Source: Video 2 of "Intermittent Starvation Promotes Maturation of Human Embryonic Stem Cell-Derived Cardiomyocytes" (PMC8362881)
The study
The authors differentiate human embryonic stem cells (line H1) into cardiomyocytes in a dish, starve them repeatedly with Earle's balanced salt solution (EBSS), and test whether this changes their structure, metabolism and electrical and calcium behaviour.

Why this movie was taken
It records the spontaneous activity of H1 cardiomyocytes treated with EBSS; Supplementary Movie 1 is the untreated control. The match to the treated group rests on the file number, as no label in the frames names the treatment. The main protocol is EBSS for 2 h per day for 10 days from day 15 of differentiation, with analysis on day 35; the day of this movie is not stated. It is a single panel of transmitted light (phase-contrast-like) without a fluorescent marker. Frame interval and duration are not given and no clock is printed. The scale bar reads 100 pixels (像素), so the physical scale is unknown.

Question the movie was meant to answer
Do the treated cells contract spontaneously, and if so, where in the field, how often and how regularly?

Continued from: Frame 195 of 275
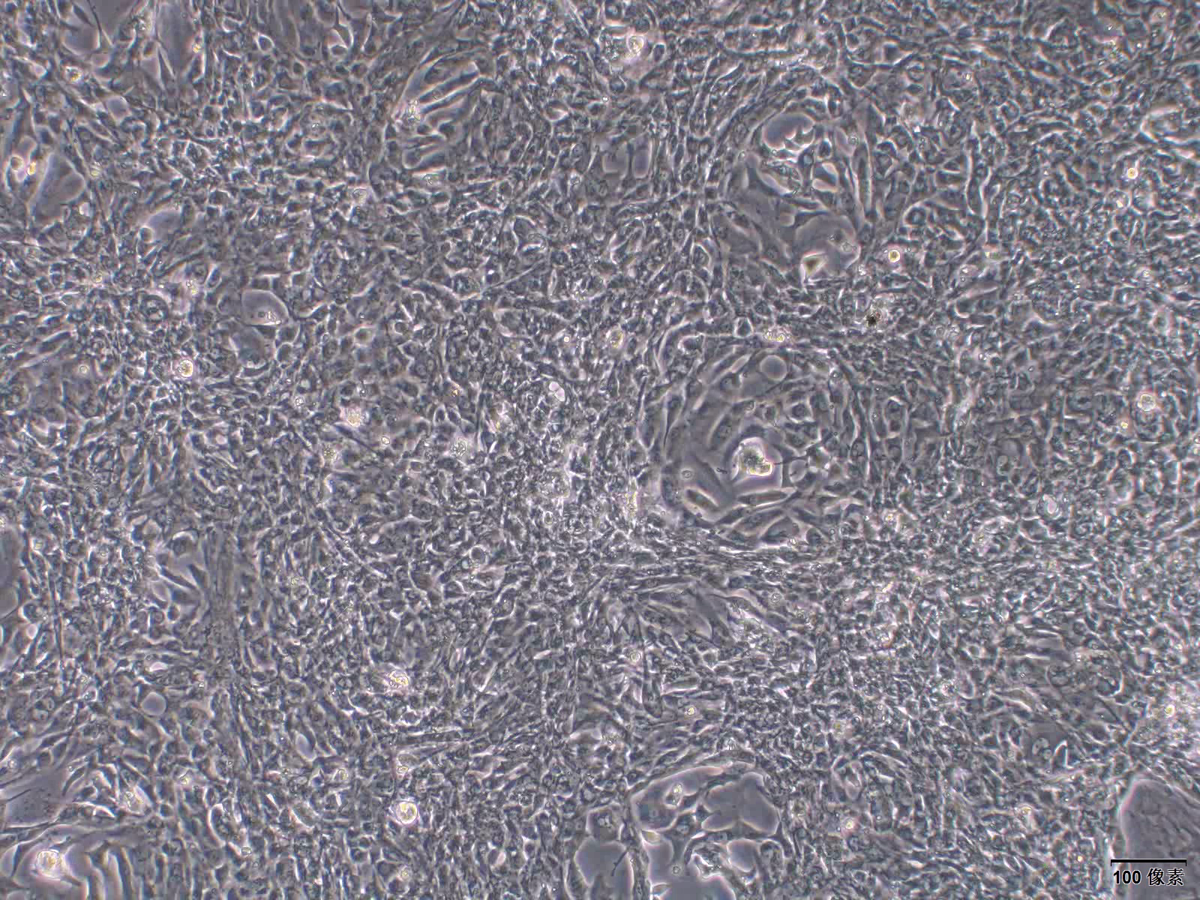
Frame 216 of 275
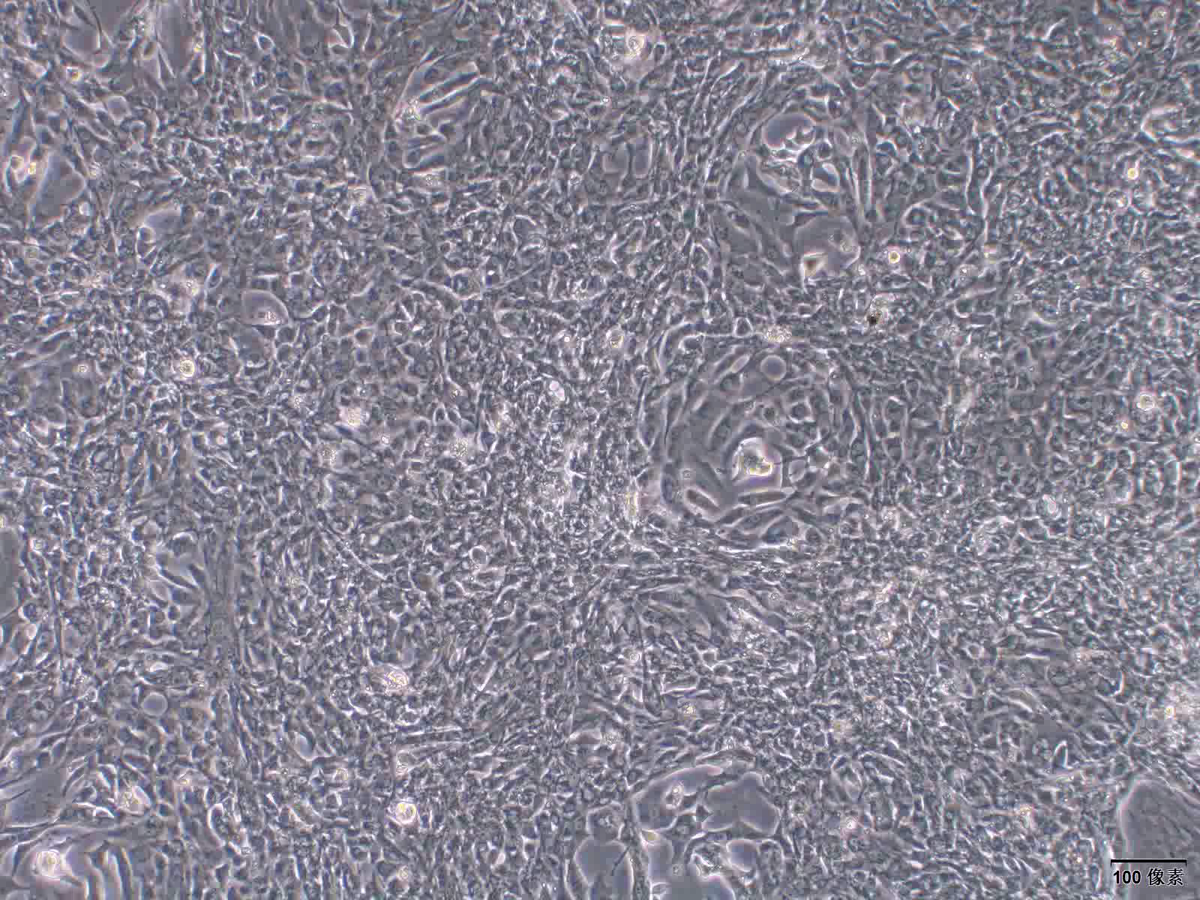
The sheet relaxes from frame 195, passes the midpoint at about frame 204, and is almost at rest by frame 210. Packed patches spread and the ringed island recoils; through frame 216 the cells then stay near their resting positions.

This contraction lasted about 25 frames between its midpoints, again close to the earlier ones. Similar contractions over unequal pauses point to regular excitation-contraction coupling behind a somewhat variable pacemaker. In other cardiac tissue, coupled resting cells draw current from leading cells and delay their approach to threshold; passive cells in the island and the flat areas could act in this way and lengthen the pause, though no electrical link to them is shown. The slow final part of relaxation recurs, as expected while the last calcium is cleared and stretched surroundings recoil. None of these features alone can be assigned to EBSS.

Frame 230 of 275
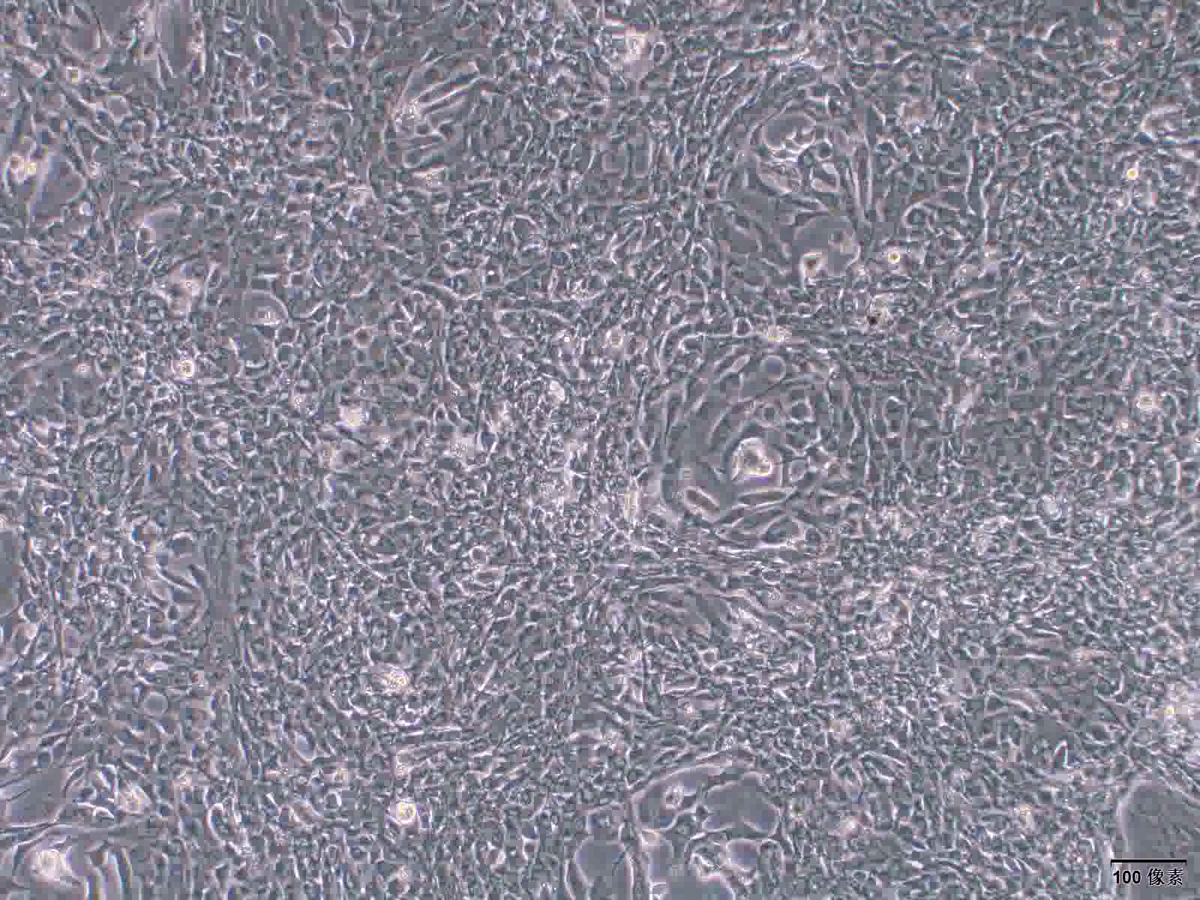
The sheet rests from frame 216 to frame 230. The last trace of displacement disappears by about frame 220, after which the packed cells, the ringed island and the flat cells on the far side keep their spacing. The abrupt tint and contrast shift in the current frame affects the whole field without moving cells, so it is a camera or compression change and not a contraction.

This is the diastolic pause after a full relaxation. In spontaneously beating human cardiomyocytes the pause ends when inward pacemaker and calcium currents outweigh outward potassium current. A stronger inward-rectifier current, as can develop with maturation, would lengthen it, and so would cooling of the dish during filming. Either could set the pace here, and neither is measured. Because the preceding pauses ended in a beat, this stillness needs no loss of excitability to explain it.

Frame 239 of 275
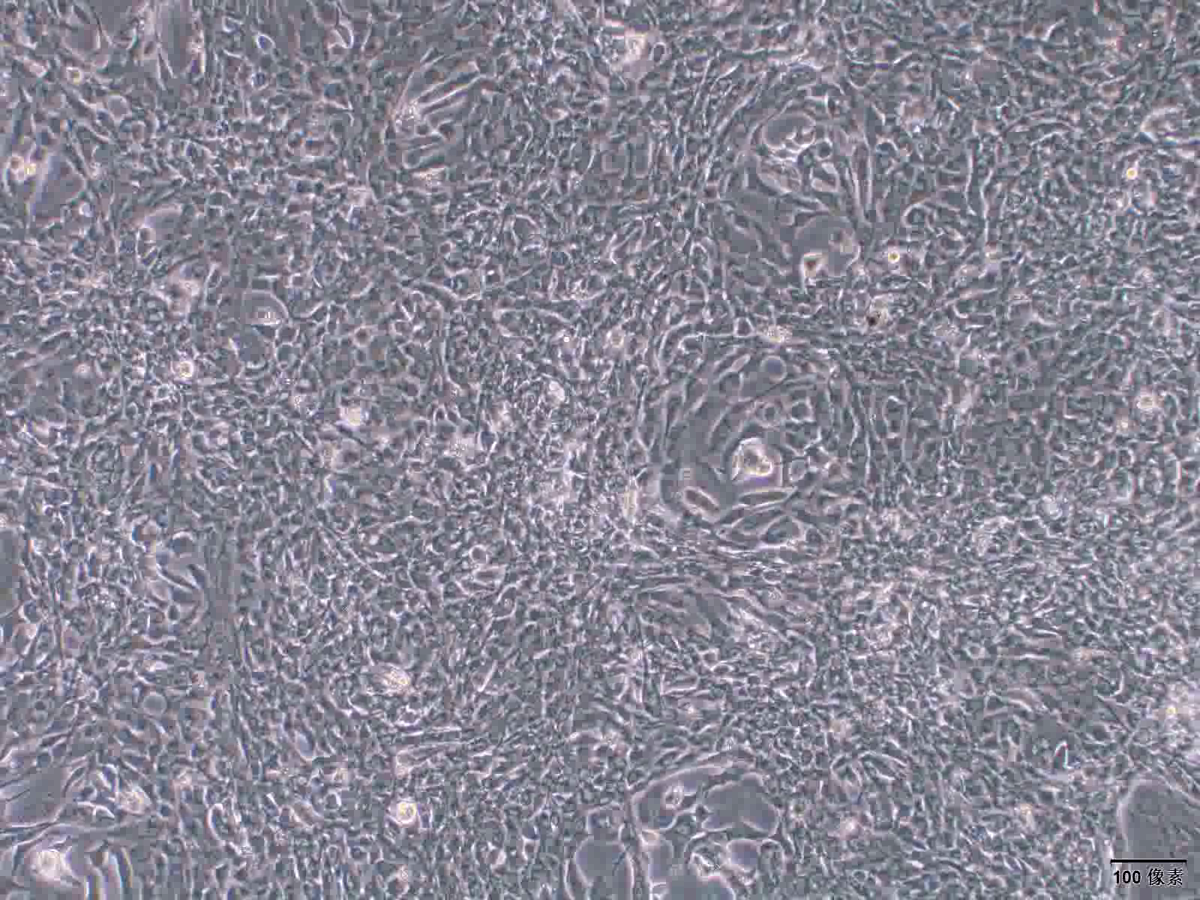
The sheet contracts again from about frame 233, and by frame 239 its packed patches have covered at least half of their excursion. The ringed island and the slender cells beside it are stretched once more, while the crowded region between the island and the dome-shaped flat cell takes part in the same beat.

The onset follows the previous one by about 60 frames, nearly the same interval as last time, so the rhythm has become steady. Participation on both sides of the island shows that this passive-looking structure does not isolate the myocytes around it. Excitation may pass round the island or through it: in other cardiac cultures non-myocytes can conduct poorly or add electrical load, so going round is the simpler guess. Mechanical pull also spreads through adhesions, but moving cells alone cannot tell whether a given patch is excited or merely dragged.

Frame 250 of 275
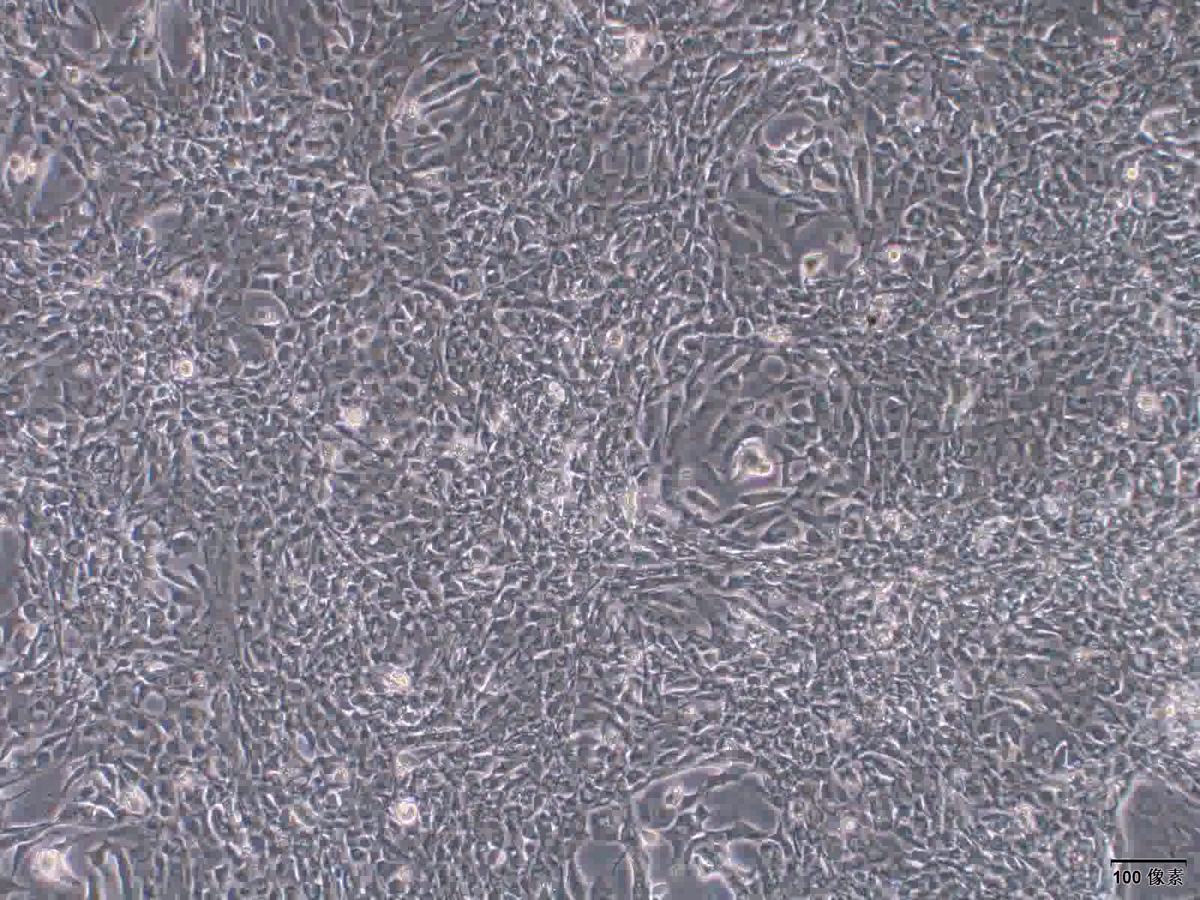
The sheet reaches full contraction by frame 240 and holds it to frame 250. Packed patches remain drawn in and the ringed island stretched, to the same extent as in the earlier beats; loss and return of border texture is compression.

Amplitude has therefore not declined over the recording, so these cells can meet the ATP and calcium demand of repeated contraction over this short time. Standard EBSS contains calcium and glucose, so starvation in it mainly withdraws amino acids and serum factors and would not by itself remove the calcium that triggers contraction. Cells recorded after such treatment could thus contract normally, with any lasting effect arising through internal remodelling of mitochondria, sarcomeres or channels. That is a guess, and the medium during recording is not stated. The steady peak says nothing about absolute force, because neither stiffness nor traction is measured.

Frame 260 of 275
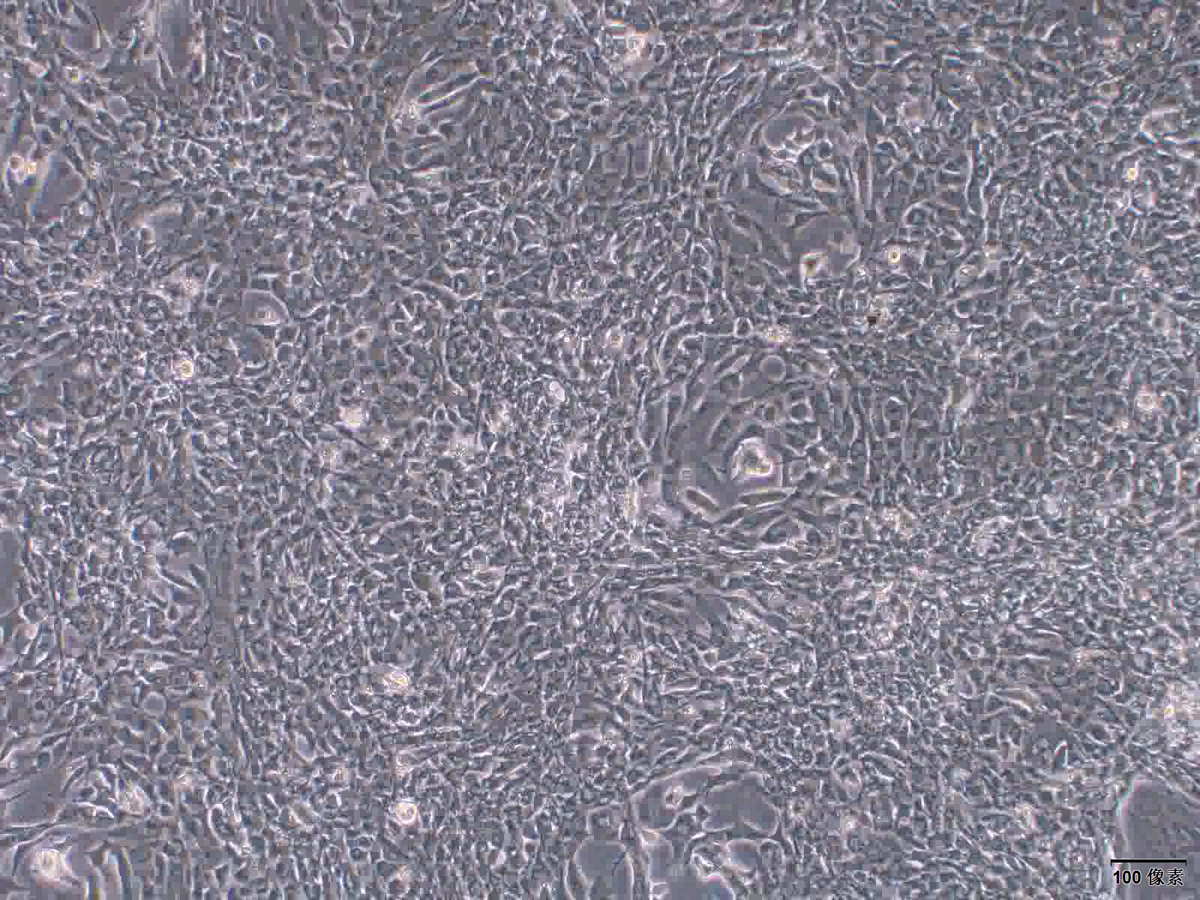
The sheet stays contracted after frame 250 and then starts to relax, with roughly a third to two-fifths of its displacement recovered by frame 260. Packed patches begin to spread, and the ringed island and the slender cells beside it lose part of their stretch.

Relaxation again starts gently and gathers speed. In hiPSC-derived sheets elsewhere, relaxation arises near the centre of the layer and depends on mechanical interaction between cells as well as on each cell's own calcium removal (PMC7511828). A similar tug between cells that have let go and cells still contracting could shape this gentle start, but the shifts are too small here to map it. The contraction has lasted about as long as earlier ones, so there is no sign of progressive slowing of relaxation. Electrical pacing at set rates would show whether contraction duration stays fixed as the pause shortens.

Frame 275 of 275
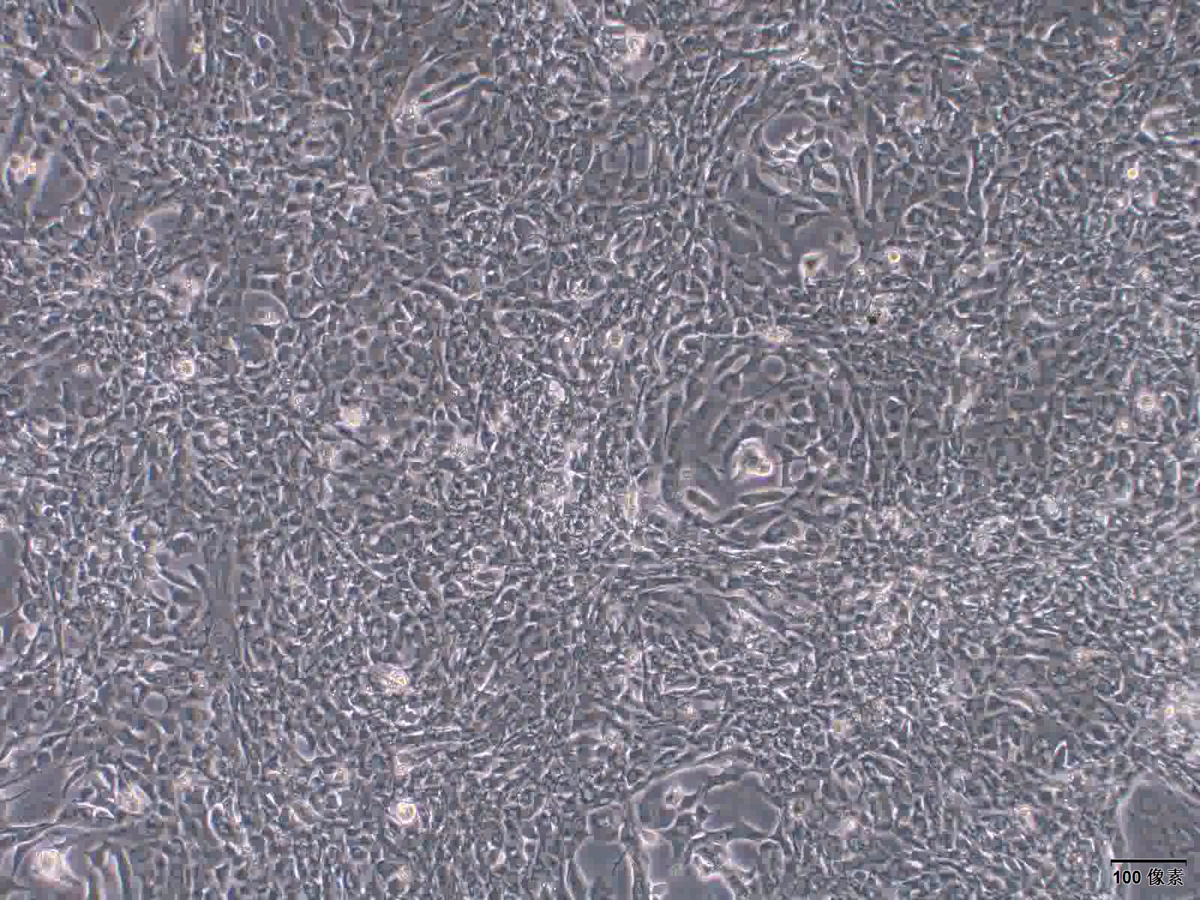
The sheet completes its relaxation by about frame 270 and ends the recording at rest. Packed patches return to the same resting positions as after each earlier beat, and the ringed island and the slender cells beside it are no longer stretched.

The treated cells have thus contracted spontaneously and in step across the field: four onsets, at about frames 65, 115, 173 and 233, besides the contraction already under way at the start. Onset intervals were about 50, 58 and 60 frames. Each fully recorded contraction lasted 25 to 27 frames between its midpoints, whereas the pauses ranged from about 24 to 49, so most variation lies in the approach to threshold. Without a frame rate these cannot be turned into beats per minute. The sheet remains attached, with no new gaps, widespread rounding or rise in resting tension. The beat is weak in appearance because it shifts cells by only a fraction of their width, not because it is local or rare.

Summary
The sheet beats spontaneously throughout the movie. It starts in a held contraction, relaxes by about frame 30, and contracts again from about frames 65, 115, 173 and 233, relaxing after each and ending at rest. Patches of small packed cells draw inward, shrinking by about 1 to 2 percent in area, while the ringed island and the slender cells beside it are stretched by about 1 percent. The large flat cells at the lower edge hardly move. Shortening and stretched regions balance because the sheet stays fixed to the dish, so cells shift by only a fraction of their width and the beat is easily mistaken for compression flicker.

Contraction completes within about five to seven frames, is held, and gives way to a relaxation lasting well over ten. In other cardiomyocytes the fast phase follows calcium entry and release, and the slow one follows calcium removal and cross-bridge detachment; neither calcium nor voltage is recorded here. The same cells move by the same amount each time and return to the same resting shape, without contracture, new gaps or widespread rounding.

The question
Yes, the treated cells contract spontaneously. Movement involves the whole field, with all regions joining within a few frames, so no single beating site or pacemaker can be picked out. Onset intervals are about 50, 58 and 60 frames. Counting the relaxation at the start, successive relaxations are about 76, 50, 58 and 60 frames apart, so the rhythm is moderately irregular at first and steady later. Amplitude is constant to within several percent. The frame rate is not given, so beats per minute are unknown.

In Supplementary Movie 1, the untreated control, the same analysis finds a field-wide beat every 40 to 48 frames. If both movies have the same frame rate, the treated field beats more slowly, but one field per group, an unstated rate and an unlabelled treatment do not allow this to be attributed to EBSS. Contraction amplitudes in the two fields cannot be compared as force.

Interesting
The contracted phase is nearly constant, at 25 to 27 frames, while the pauses vary from about 24 to 49. Pacemaker drive therefore seems more variable than the contraction it triggers. Confidence in the timing is high to within a few frames, because compression blurs the exact onset, but the cause is inferred from few beats. Simultaneous voltage and calcium imaging over many beats, with electrical pacing, would test it.

The ringed island and its slender neighbours widen when packed cells shorten. They are probably non-myocytes or weakly contractile cells stretched by myocytes around them. The stretch is measured; identity is a guess. Troponin T, vimentin and connexin 43 staining with traction force microscopy would test it.

The sheet holds its contraction for many frames before letting go. A long action potential, slow calcium removal or mechanical coupling between early and late cells could each cause this. The hold is clear; its cause is not. Calcium and voltage transients recorded together with motion in treated and control cultures, at a known frame rate, would separate these.

